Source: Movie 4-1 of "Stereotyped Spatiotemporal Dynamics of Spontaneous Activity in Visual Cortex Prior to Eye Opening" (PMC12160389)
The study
The authors use wide-field imaging at 50 Hz (20 ms per frame) to record hours of spontaneous activity in the visual cortex of lightly anaesthetised ferret kits, aged P23-28, before eye opening. The animals sit in a dark room facing a black screen. They study how activity is arranged in space and time within brief events.

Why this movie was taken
It shows individual events from one recording side by side. Neurons express the calcium sensor GCaMP8m from a virus; brighter means more activity. The images are probably deconvolved to emphasise new activity, as in the paper's other movies, but this caption does not say so. Eight panels each show a separate event. The top row is labelled Cluster 1 and the bottom row Cluster 3, groups assigned by a correlation-based algorithm applied to 100 ms events. Printed minutes give when each event began in the session; they are not a running clock. No scale bar is shown.

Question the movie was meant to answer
Where does activity appear and how does it change during each event, and how do events compare within and between rows?

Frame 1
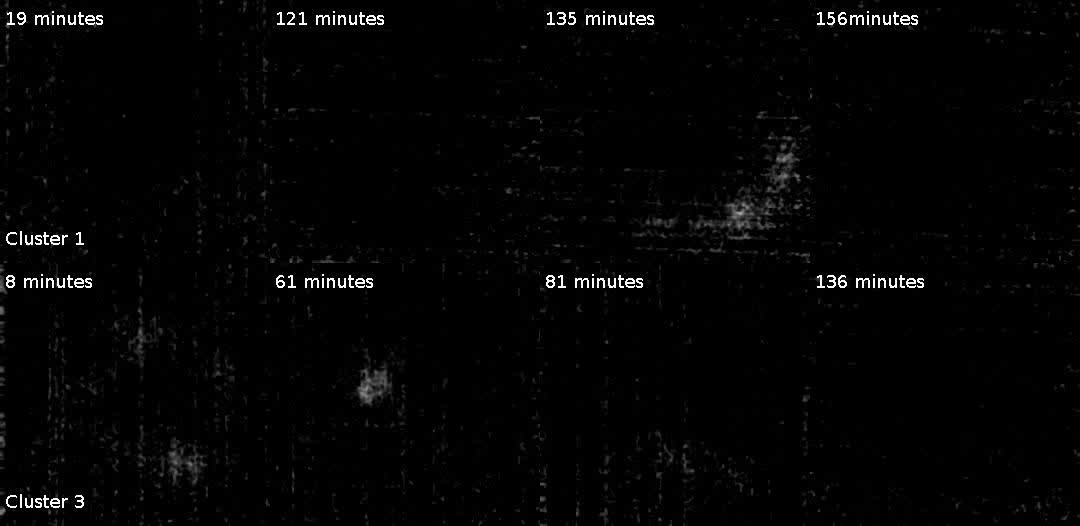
The system is the visual cortex of a ferret kit shortly before its eyes open. Excitatory neurons here are wired mainly to near neighbours, while inhibitory cells limit the spread; the long horizontal axons that later join similarly tuned sites are still poorly developed about a week before eye opening (PMC11109213). In other work at this stage, these circuits produce spontaneous events in which patches of neurons, or modules, fire together. The correlated networks predict later visual responses and persist when feedforward input is silenced (PMC8654369), so cortex can sustain them, although thalamic and retinal input can contribute. When neurons fire, calcium enters and GCaMP8m brightens; wide-field imaging pools many cells and their processes, so a patch reports a local population. The movie asks whether events minutes to hours apart recruit the same places in the same order, within and between clusters.

Most of the cortex is quiet, as expected 40 ms before the onset time assigned to the events (a companion movie shows the 136-minute event with a clock). A few populations already fire. In Cluster 3, the 61-minute event occupies one compact patch, the 8-minute event has two separated, weaker foci and the 81-minute event is barely detectable. In Cluster 1, only 135 minutes is clear, as two neighbouring patches joined by weaker signal. The others lack a convincing focus; the straight streaks are probably processing noise. Cortex is therefore not equally silent before each event, and events sharing a cluster do not look alike at this instant.

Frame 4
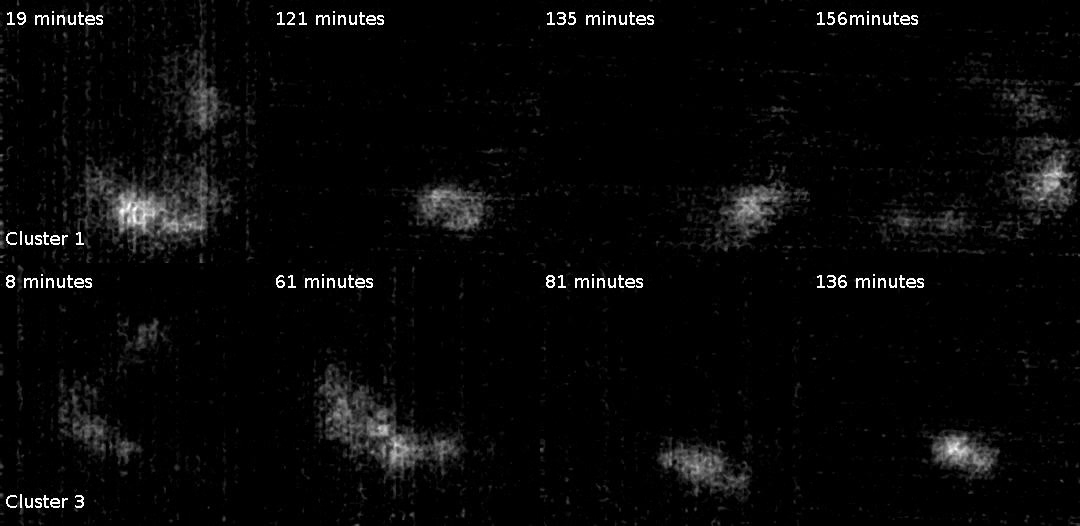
The early firing dies away before the events themselves ignite: at -20 ms the cortex is almost quiet everywhere, including the 8-, 61- and 135-minute foci. At onset, 20 ms later, fresh activity appears, mostly as one compact patch. The 61-minute event restarts in cortex next to its earlier patch and the 8-minute event at a new site, whereas 135 minutes relights one earlier focus. The pre-onset firing therefore did not simply grow into the event. At 156 minutes separate weak foci up to about 2 mm apart light within the same 20 ms, which argues against a single travelling front; shared input or a network already close to threshold could do this.

Local excitation then probably recruits neighbours, because another 20 ms on most patches have widened: the 61-minute patch into an oblique band, the 19-minute patch into a strip with a separate upper focus. The 8- and 121-minute starting cores already dim as adjoining cortex lights, as inhibition or adaptation would produce.

The Cluster 3 events occupy different portions of a similar oblique band. Cluster 1 mainly engages a lower strip, with an additional upper focus at 19 and 156 minutes. Yet the 121-, 81- and 136-minute patches overlap across clusters, so location at one instant does not separate the groups; their sequences might.

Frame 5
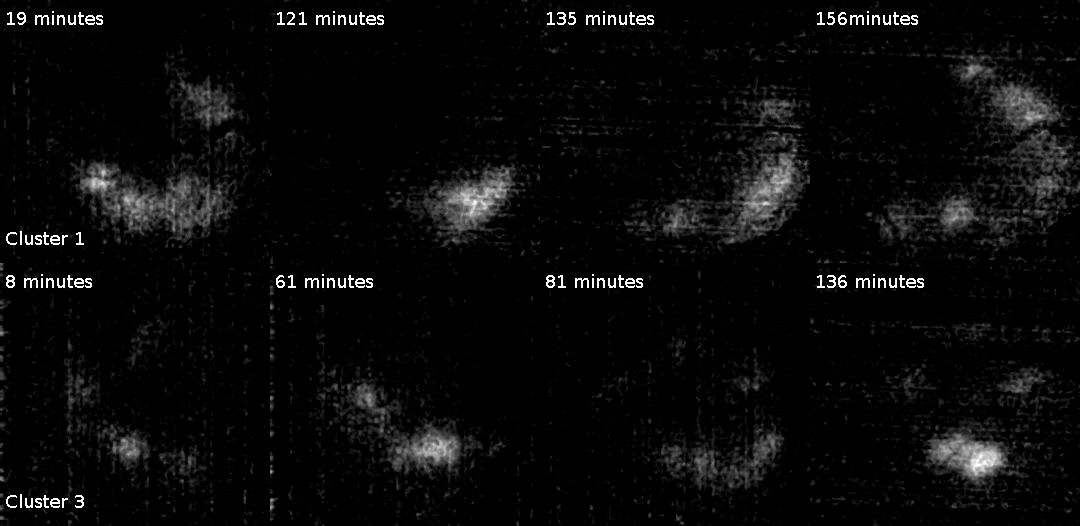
Firing now passes to neighbouring cortex in most events, 40 ms after onset, and several populations that led fall quiet. In Cluster 3, activity shifts along the oblique band towards its lower end at 8 and 61 minutes, and the 81-minute patch fades into a weak arc reaching further along. The 61-minute band also breaks into two foci as the cortex between them dims, suggesting that modules differ in how long they fire, perhaps through uneven inhibition or adaptation. The 136-minute patch instead keeps firing, brightens and grows, so starting cortex need not shut down before activity spreads. Weak detached foci also appear in upper cortex at 136 minutes, and one faintly at 81, so distant modules are beginning to join.

Cluster 1 is less uniform. The 121- and 135-minute events advance towards the same end of the lower strip, the 19-minute strip gains activity at both ends, and the 156-minute event strengthens in upper cortex and a distant lower focus while its strongest site dims. A detached focus also appears at 135 minutes. Local spread could explain the adjacent shifts. The detached sites, up to about 1 mm from existing activity, could reflect shared input, relay through weakly active cortex, or a network that amplifies several spaced peaks together. The thin gap beneath the upper patch at 19 and 156 minutes is a blood vessel, which matches other recordings of this field, not silent cortex.

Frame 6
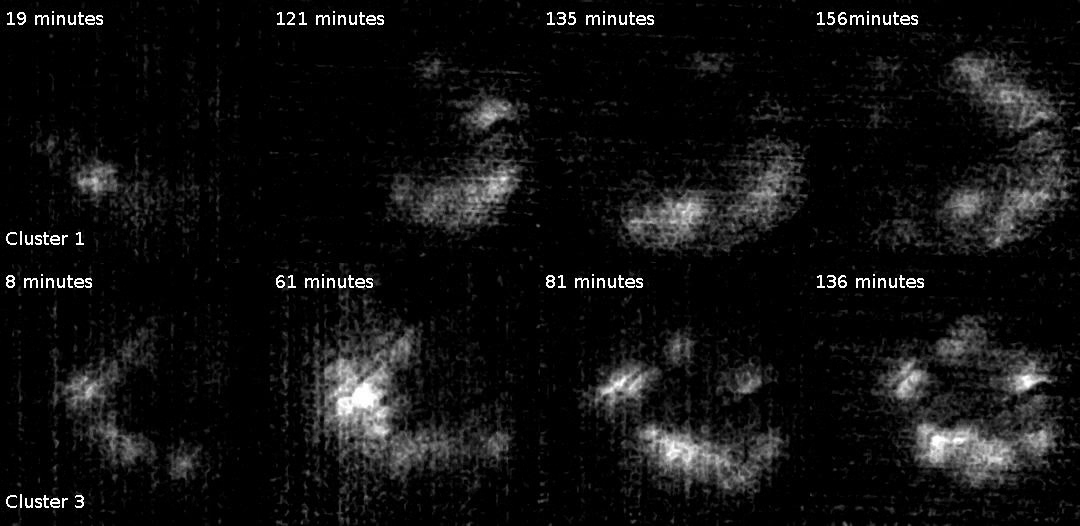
Several distant populations now fire together, and total activity is highest so far in seven of the eight events, 60 ms after onset; only 19 minutes is already declining. Excitation therefore reaches a distributed network rather than following a one-way path. The 61-minute event reverses its downward shift, returning strongly to the upper end of its oblique band while its lower focus fades into a weaker strip. At 81 and 136 minutes the upper foci that were faint a moment ago become strong, so patches surround a dimmer centre in a ring about 1.3 mm across. Such spaced patches need not mean long axons: in ferrets at this age, short-range excitation with lateral inhibition can organise uniform stimulation into separated peaks (PMC11109213). Shared input remains possible.

All four Cluster 3 events now include one upper site on the oblique-band side, at different strengths, while the matching cortex stays at background in Cluster 1. This is the clearest local separation between the rows so far, though the lower strip and the opposite upper focus appear in both. Whole patterns are less tidy, because Cluster 1 remains varied: the 19-minute event shrinks to one end of its strip, while 121 minutes adds upper foci, 135 strengthens along the lower strip, and 156 stays widespread.

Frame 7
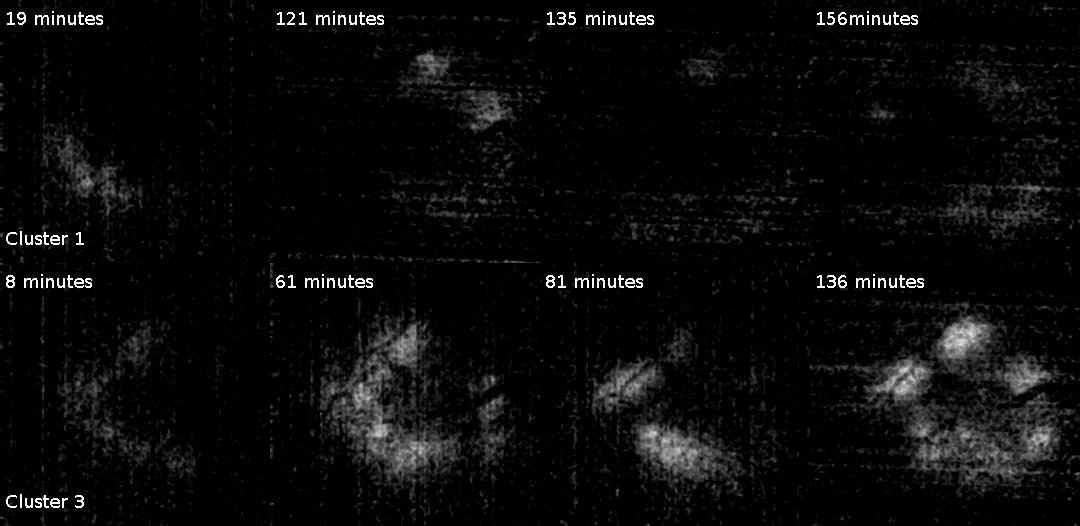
Firing is collapsing across much of Cluster 1, which falls to just over a third of its level 20 ms earlier, but three of the four Cluster 3 events hold on through distant populations. The 135-minute event falls nearly silent and the 156-minute event to about a third, and at 121 minutes the lower strip shuts down while two upper foci persist, the uppermost strengthening. Inhibition, adaptation or synaptic depression could end firing at different times in each module.

In Cluster 3, the 61-minute hotspot dims while the lower cortex it had recruited keeps firing, so activity evens out along a curved path. A weaker population lights on the opposite side, split in two by the vessel. At 136 minutes the uppermost focus more than doubles as the lower strip weakens, shifting the ring's balance upwards. The 81-minute event loses its opposite focus but keeps two strong sites, and the 8-minute event fades. Shared sites therefore do not imply shared timing or duration. The 19-minute patch extends weakly into the outer part of the oblique band, near where the 8- and 61-minute events ignited, so Cluster 1 can enter that territory, but it stops about half a millimetre short of Cluster 3's upper site.

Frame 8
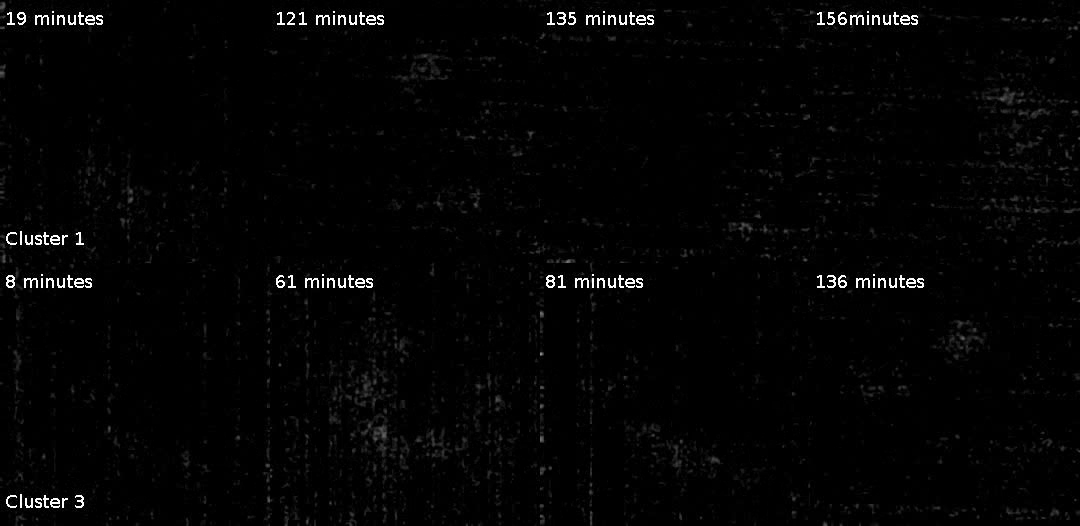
Firing has now stopped across nearly all of the cortex in both clusters, 100 ms after onset, and the populations fade where they were instead of handing activity on to new sites. The 136-minute ring collapses almost completely within 20 ms, leaving a faint trace mainly at its uppermost focus. Weak activity also lingers along the 61-minute curve, in the lower strip at 81 minutes and in upper cortex at 121 and 156 minutes, all places that were active a moment ago.

The ring's distant modules falling silent together may mean that they depended on one another's excitation, so the network fails once inhibition, adaptation or synaptic depression weakens enough of it. Loss of a shared input could do the same, and the movie cannot choose between them. The images are deconvolved, since the 136-minute event is identical in a companion movie described that way, so the dimming mainly reports firing stopping and not slow calcium clearance.

Cluster 3's longer activity was therefore a lag of only about 20 ms. The similar endings do not separate the clusters, and partly reflect the study's choice of events lasting about 100 ms.

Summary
In the ferret kit's visual cortex, excitatory neurons recruit near neighbours while inhibition limits them; long horizontal axons are still poorly developed. GCaMP8m reports each local population's firing. The printed minutes (8 to 156) mark when events began, not progress within them. The 136-minute event appears with a clock in a companion movie, so the frames run in 20 ms steps from -40 to 100 ms, assuming all eight panels are aligned alike.

Weak foci at 8, 61 and 135 minutes died away before onset. Each event then ignited in local cortex, usually as one compact patch, though 156 minutes began with separated foci. Within 20 to 40 ms activity widened or moved to adjoining cortex as several leading sites dimmed, and separate foci joined. Distributed modules were active together by 60 ms, when seven events had grown to their strongest level so far. Cluster 1 mostly collapsed by 80 ms, while the 61-, 81- and 136-minute events of Cluster 3 stayed strong about 20 ms longer. By 100 ms nearly all populations were silent. Short-range excitation followed by inhibition or adaptation could explain the local handover; distant foci could come from shared input or from a network with lateral inhibition that forms spaced peaks without long axons (PMC11109213).

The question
The movie answers partly. Activity appears as patches, moves into adjoining cortex (0 to 40 ms), recruits separate foci (40 to 60 ms) and then fades (80 to 100 ms). Within a row, events share territory but not exact order, extent or duration. Averaged over each event, the printed grouping separates these eight better than any other four-and-four split. Cluster 3 adds an upper site, active in all four events at 60 ms and at background in Cluster 1. The separation is still incomplete: the lower strip and opposite upper focus occur in both rows, and the 19-minute average pattern resembles the 81-minute one (correlation 0.62) more than any Cluster 1 event (0.38 to 0.48). Eight chosen events cannot test the clusters generally. A scale bar in a companion movie of the same field puts the 136-minute ring at about 1.3 mm across, but 20 ms steps are too coarse to tell smooth spread from jumps between modules.

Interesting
1. Cortex produced a Cluster 1 event at 135 minutes and a Cluster 3 event at 136, while events over two hours apart share a cluster. The network may switch between patterns rather than drift slowly. Moderately sure; test cluster order against shuffled sequences and anaesthetic state across whole sessions.

2. The 121- and 81-minute events ignite in overlapping lower patches, and both reach the same end of the strip and the same opposite upper focus. Only 81 adds the strong Cluster 3 site, so they diverge by what is added rather than by taking opposite routes. Recent firing or differing inputs may set this. The overlap is clear, the cause uncertain; repeatedly stimulate that patch optogenetically and see whether the extra site depends on prior activity.

3. Active sites lie around a central zone that stays dim in all eight events, most strikingly in the 136-minute ring. A different event in a companion movie of the same field fires strongly there at 40 to 60 ms, so missing sensor or a vessel cannot explain the dimness. The zone is probably inhibited or left out of these two event groups. Check whether it belongs to other clusters, and record there with electrodes during ring events to separate inhibition from lack of drive.

